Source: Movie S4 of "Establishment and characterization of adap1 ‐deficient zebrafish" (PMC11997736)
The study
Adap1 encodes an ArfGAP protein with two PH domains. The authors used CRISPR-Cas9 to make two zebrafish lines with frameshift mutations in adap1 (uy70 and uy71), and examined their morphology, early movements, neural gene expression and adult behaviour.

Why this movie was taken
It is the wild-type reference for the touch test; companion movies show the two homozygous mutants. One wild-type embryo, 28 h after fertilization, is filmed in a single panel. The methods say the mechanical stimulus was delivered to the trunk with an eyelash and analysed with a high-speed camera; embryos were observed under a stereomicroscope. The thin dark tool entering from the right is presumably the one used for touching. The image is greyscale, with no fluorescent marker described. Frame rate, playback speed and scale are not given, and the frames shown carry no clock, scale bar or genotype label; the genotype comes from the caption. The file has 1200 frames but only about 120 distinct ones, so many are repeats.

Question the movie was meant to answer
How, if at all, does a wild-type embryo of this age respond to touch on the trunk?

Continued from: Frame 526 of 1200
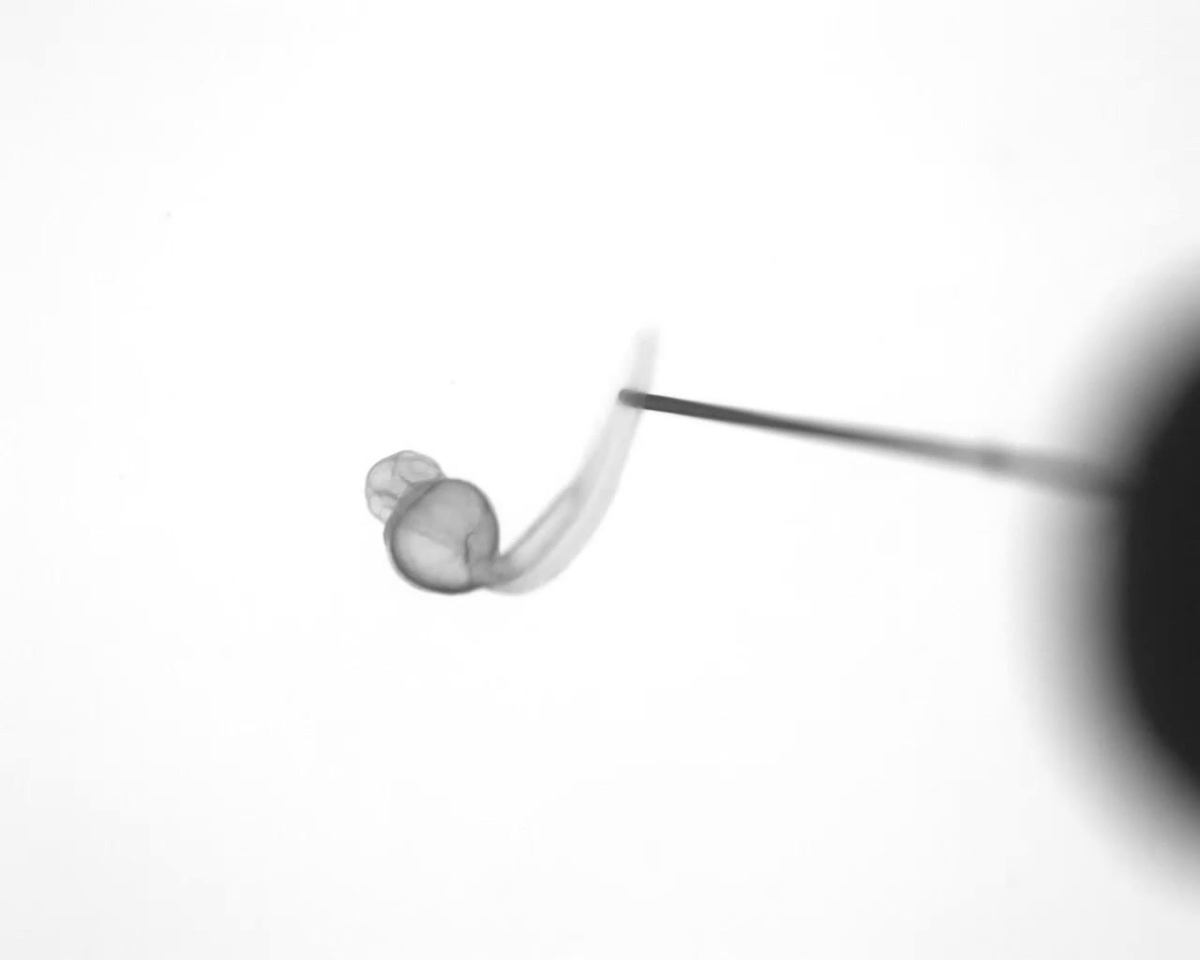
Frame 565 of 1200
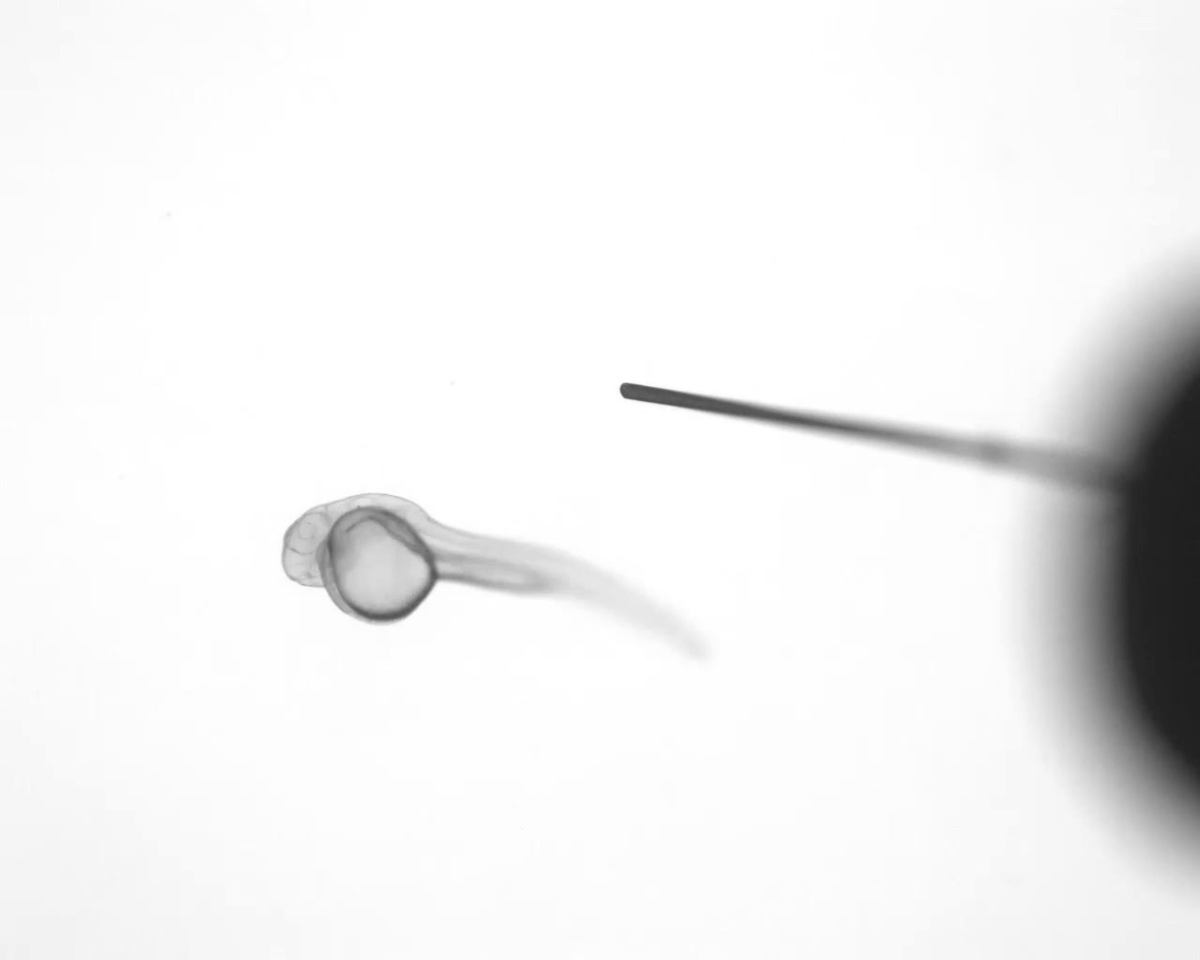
The embryo completes its second bend and begins to reverse it, so its spinal circuit is probably alternating the two flanks instead of giving a single withdrawal. The bend that began just behind the yolk spreads into the tail and pulls it clear of the tool. The trunk then straightens next to the yolk while the tail tip is still curved, and finally the tail whips past the body axis into a shallow curve of opposite sense. This repeated head-to-tail order strengthens the travelling-wave reading.

The yolk moves headward by more than half its diameter, mostly while the tail unfolds, so the stroke is probably pushing against water. The tool is now clear of the body, so continued contact is not needed to keep the movement going.

The newest curve could still be elastic recoil or partly a result of rolling: the embryo has turned back toward a side view and its tail is out of focus. Another strong bend would make a swimming burst more convincing.

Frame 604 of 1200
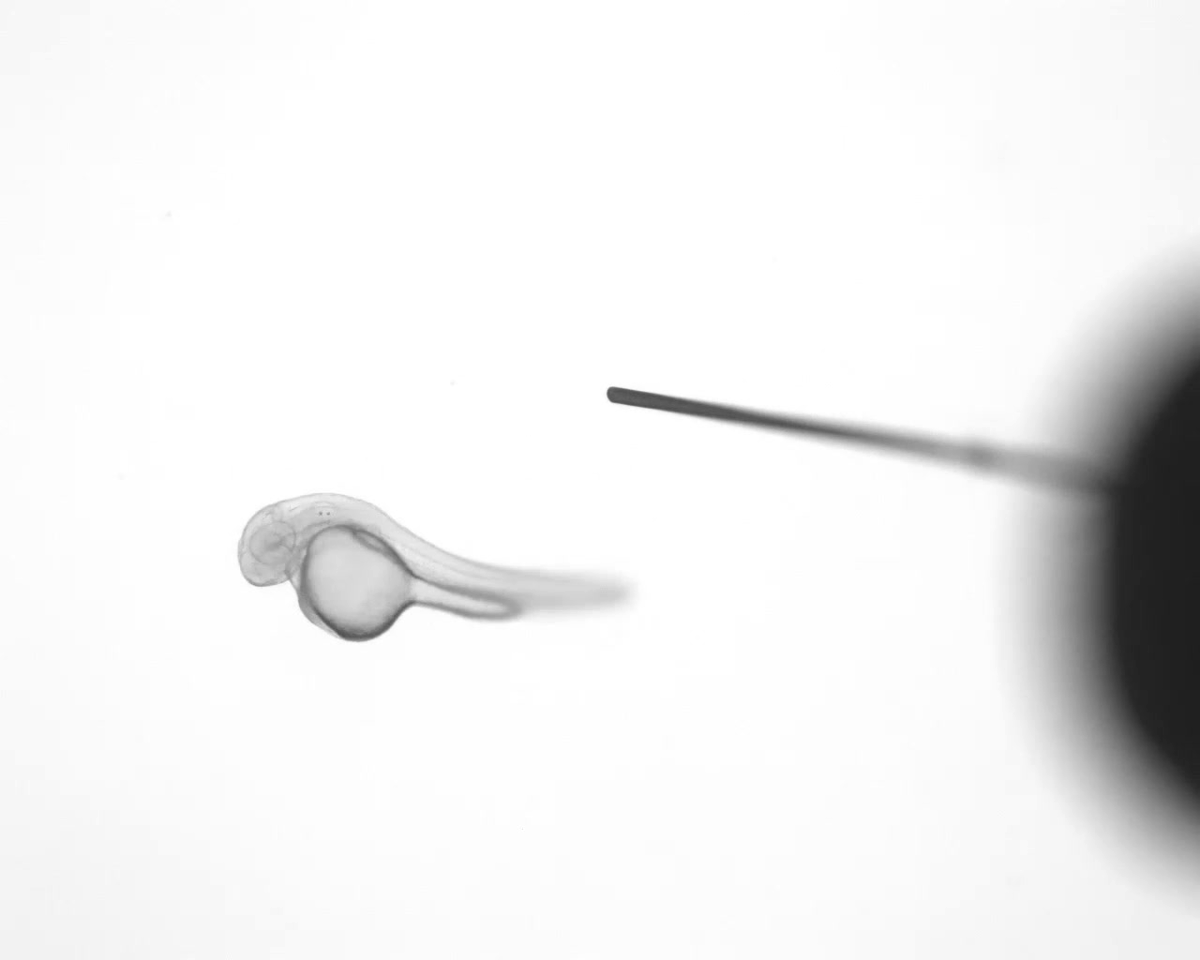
The embryo's escape is either losing vigour or continuing in depth. No new strong bend shows in outline, and it drifts headward by only about a quarter of a yolk diameter, well below the displacement of the previous stroke. It rolls back to a side view, bringing the eye and both otoliths into clear profile. The tail swings back past the line of the trunk, ending slightly tilted toward the dorsal side.

The tail has not relaxed to straight. Its tip moves headward faster than the yolk and stays blurred, so the body now looks about a fifth shorter than at rest even as the head extends forward from the yolk. In a fish lying on its side, a sideways bend points toward or away from the camera, giving just this foreshortening. Motor neurons may therefore still be driving one flank strongly, or the tail may be tilted while recoil and drag finish the stroke.

The roll makes it hard to tell whether the newest curve was a separate active bend, and the hidden bend could itself be another stroke, so sustained swimming remains unproven. The tool stays clear of the skin.

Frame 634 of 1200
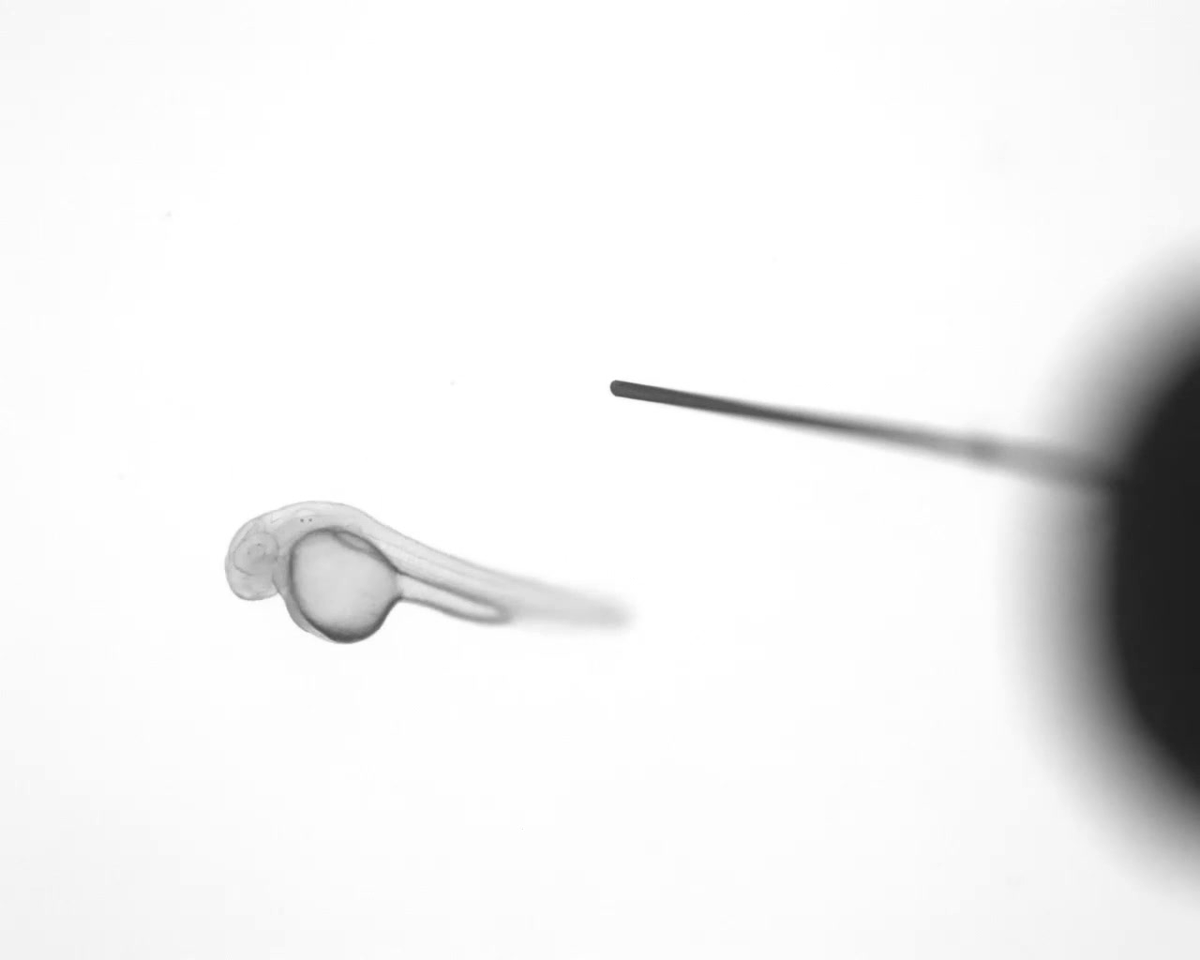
The embryo is probably coming out of its last tail stroke and coasting, with any remaining muscle drive weak or hidden in depth. It first drifts headward almost as a unit. Then, in one short step, the head advances while the tail tip shifts slightly tailward, so the body looks a little longer and the trunk and tail form a straighter line behind the yolk. The final pose then holds, although this is probably a repeated image rather than true rest.

This lengthening suggests that the foreshortened tail is unbending. The active flank may be relaxing, with elastic recoil returning the axis toward straight, or the opposite flank may be starting to contract. The tail remains blurred, so it has not settled in the focal plane.

The yolk advances only about an eighth of its diameter, favouring a fading glide over a strong new stroke. The tool stays well clear, so fresh touch is not driving this motion.

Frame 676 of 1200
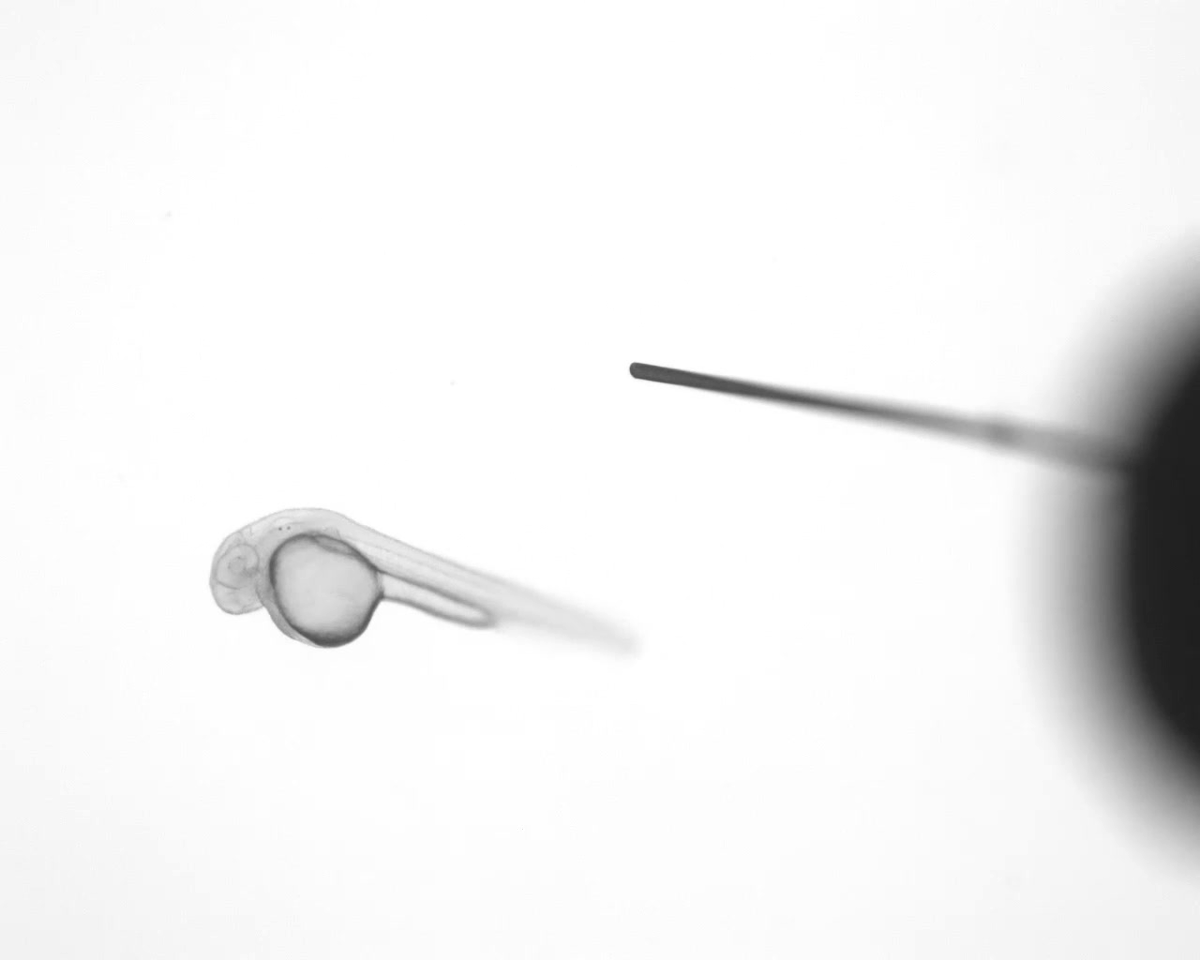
The embryo is probably gliding to a stop while its trunk and tail relax toward a straight axis. The tail tip swings toward the ventral side and slightly tailward, most of it in the first half of the interval, then slows. Meanwhile the head keeps drifting forward, so the body looks a little longer. The tail also becomes somewhat sharper, as expected if a bend in depth is opening and returning it toward the focal plane.

The tail slows without a visible bend of the opposite sense. This favours falling motor drive and elastic recoil over a new contraction of the other flank, the alternative left open earlier, although a weak bend toward the camera could be missed. Trunk muscle bends the body mainly sideways, so the ventral swing seen in side view is probably uncurling plus slight tilting.

The yolk advances only about a fifth of its diameter and the tool retreats further, so the response appears to be ending as a brief burst.

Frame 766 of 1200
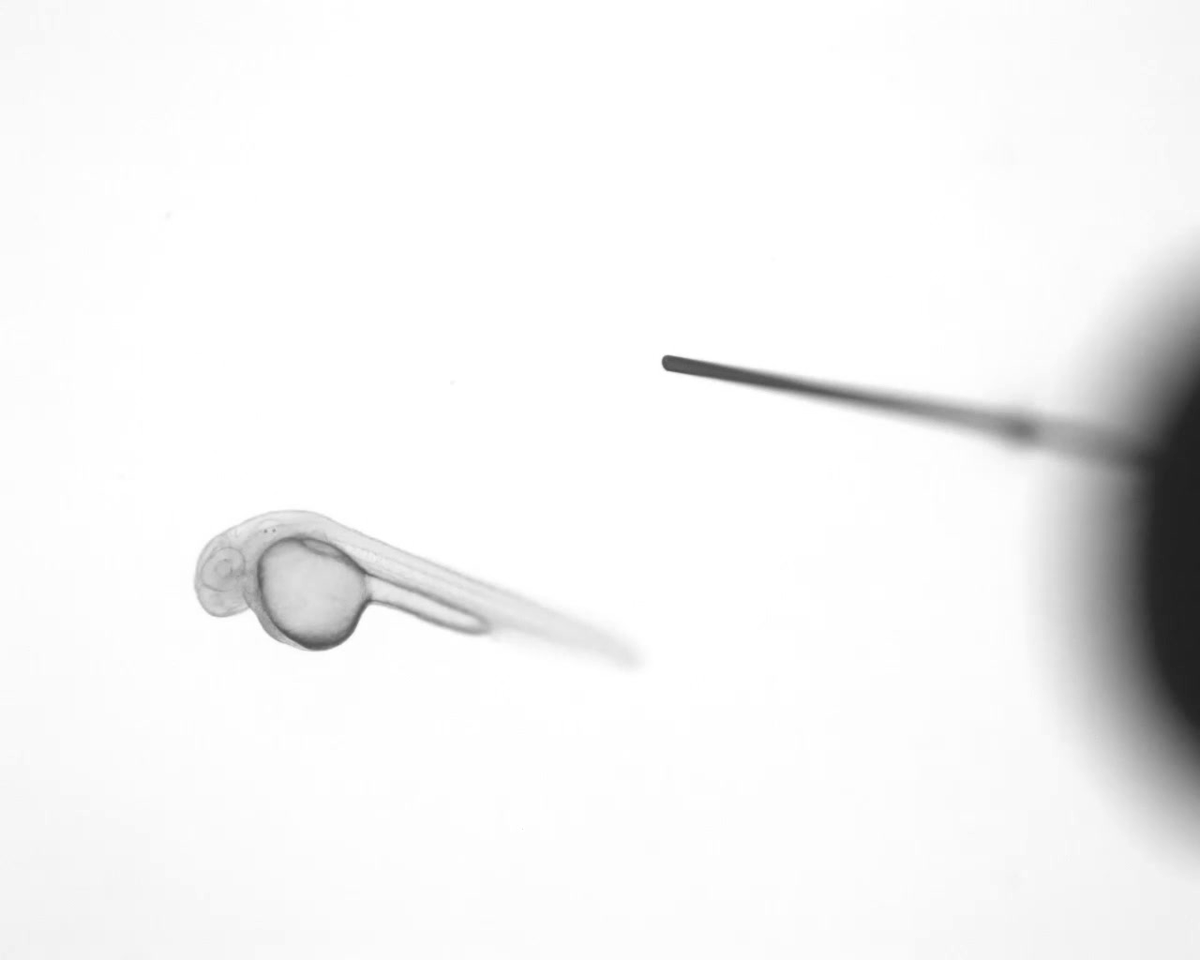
The embryo is probably no longer swimming: its axis finishes straightening while water drag brings the glide almost to a stop. The yolk advances only about a ninth of its diameter over an interval twice as long as the last, so it drifts at roughly a quarter of the earlier speed. The head creeps forward while the tail tip settles slightly ventrally. The body therefore looks about 5% longer, and the tail becomes sharper though its tip remains blurred.

This slow, one-way change, with no visible reversal, suggests that motor drive has fallen and that the stiff notochord and passive muscle are springing back. Weak contraction hidden in depth cannot be excluded. The steady pose of the eye and otoliths shows that the roll has also largely ended.

The burst fades without further contact, as the tool keeps retreating, so the spinal and hindbrain circuit probably ended it by itself. In other work, touch-evoked swimming at this age is likewise brief.

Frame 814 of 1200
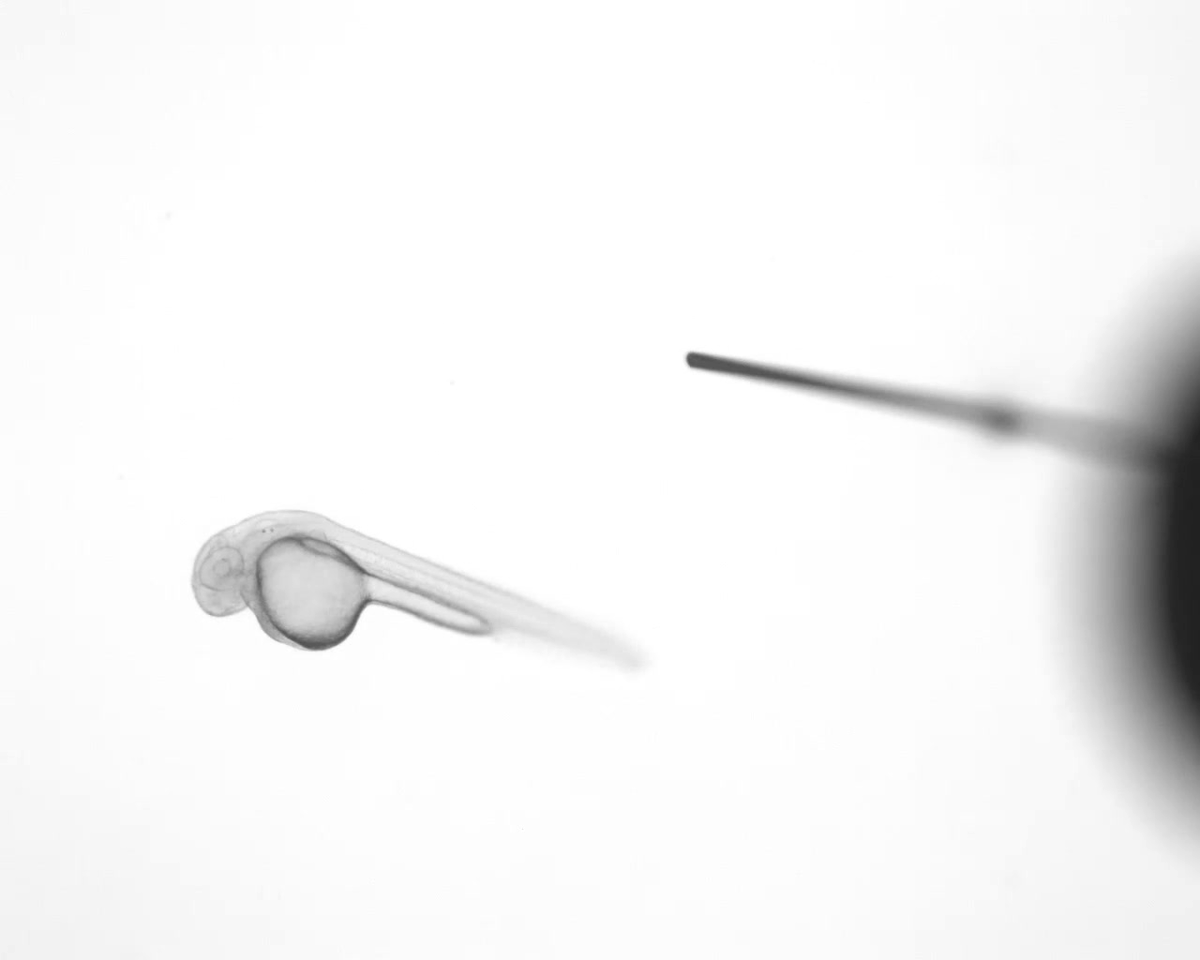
The embryo has almost come to rest, and its trunk muscle shows no sign of starting another stroke. The yolk shifts headward by only about 2% of its diameter, so water drag has taken up nearly all the momentum left from the escape. The eye and otoliths keep their side-on pose, so the body is no longer visibly rolling.

The tail tip still creeps slightly tailward and becomes a little clearer, while the head barely advances. This small lengthening probably reflects the last of the bend in depth opening, as the notochord and relaxing muscle spring back, rather than forward swimming. The tip stays blurred, so it may still be slightly bent, or simply tilted out of the focal plane.

The absence of a reversal or a fresh coil supports the earlier reading that the motor circuit has fallen quiet after a brief burst. The few distinct frames here cannot show whether spontaneous coiling will return.

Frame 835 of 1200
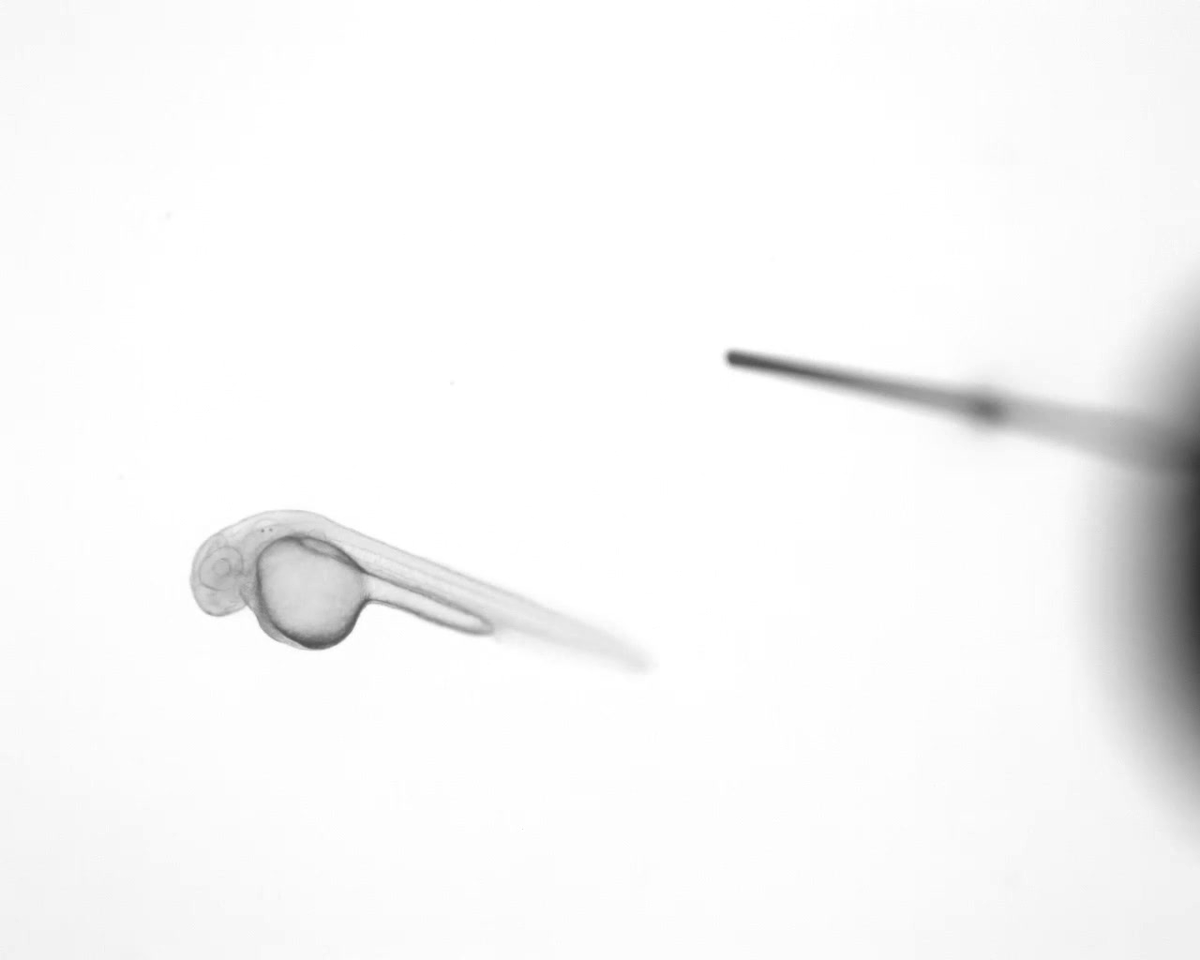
The embryo has stopped gliding, and its motor circuit still shows no sign of starting another stroke. The yolk holds its place, so water drag has used up the momentum of the escape, and the eye and otoliths keep their side-on pose. The tail tip alone still creeps tailward, by about 1% of body length, continuing the slow opening of the bend in depth. With the yolk still, this is more likely passive straightening by the notochord and relaxed muscle than swimming.

The tool keeps withdrawing, well clear of the skin, without provoking a twitch. As during its slow approach, nearby movement without contact produces no visible response, which fits the reading that touch on the trunk set off the burst. Only a few distinct frames are covered, though, so this short quiet cannot distinguish a circuit that has settled from one that is briefly refractory.

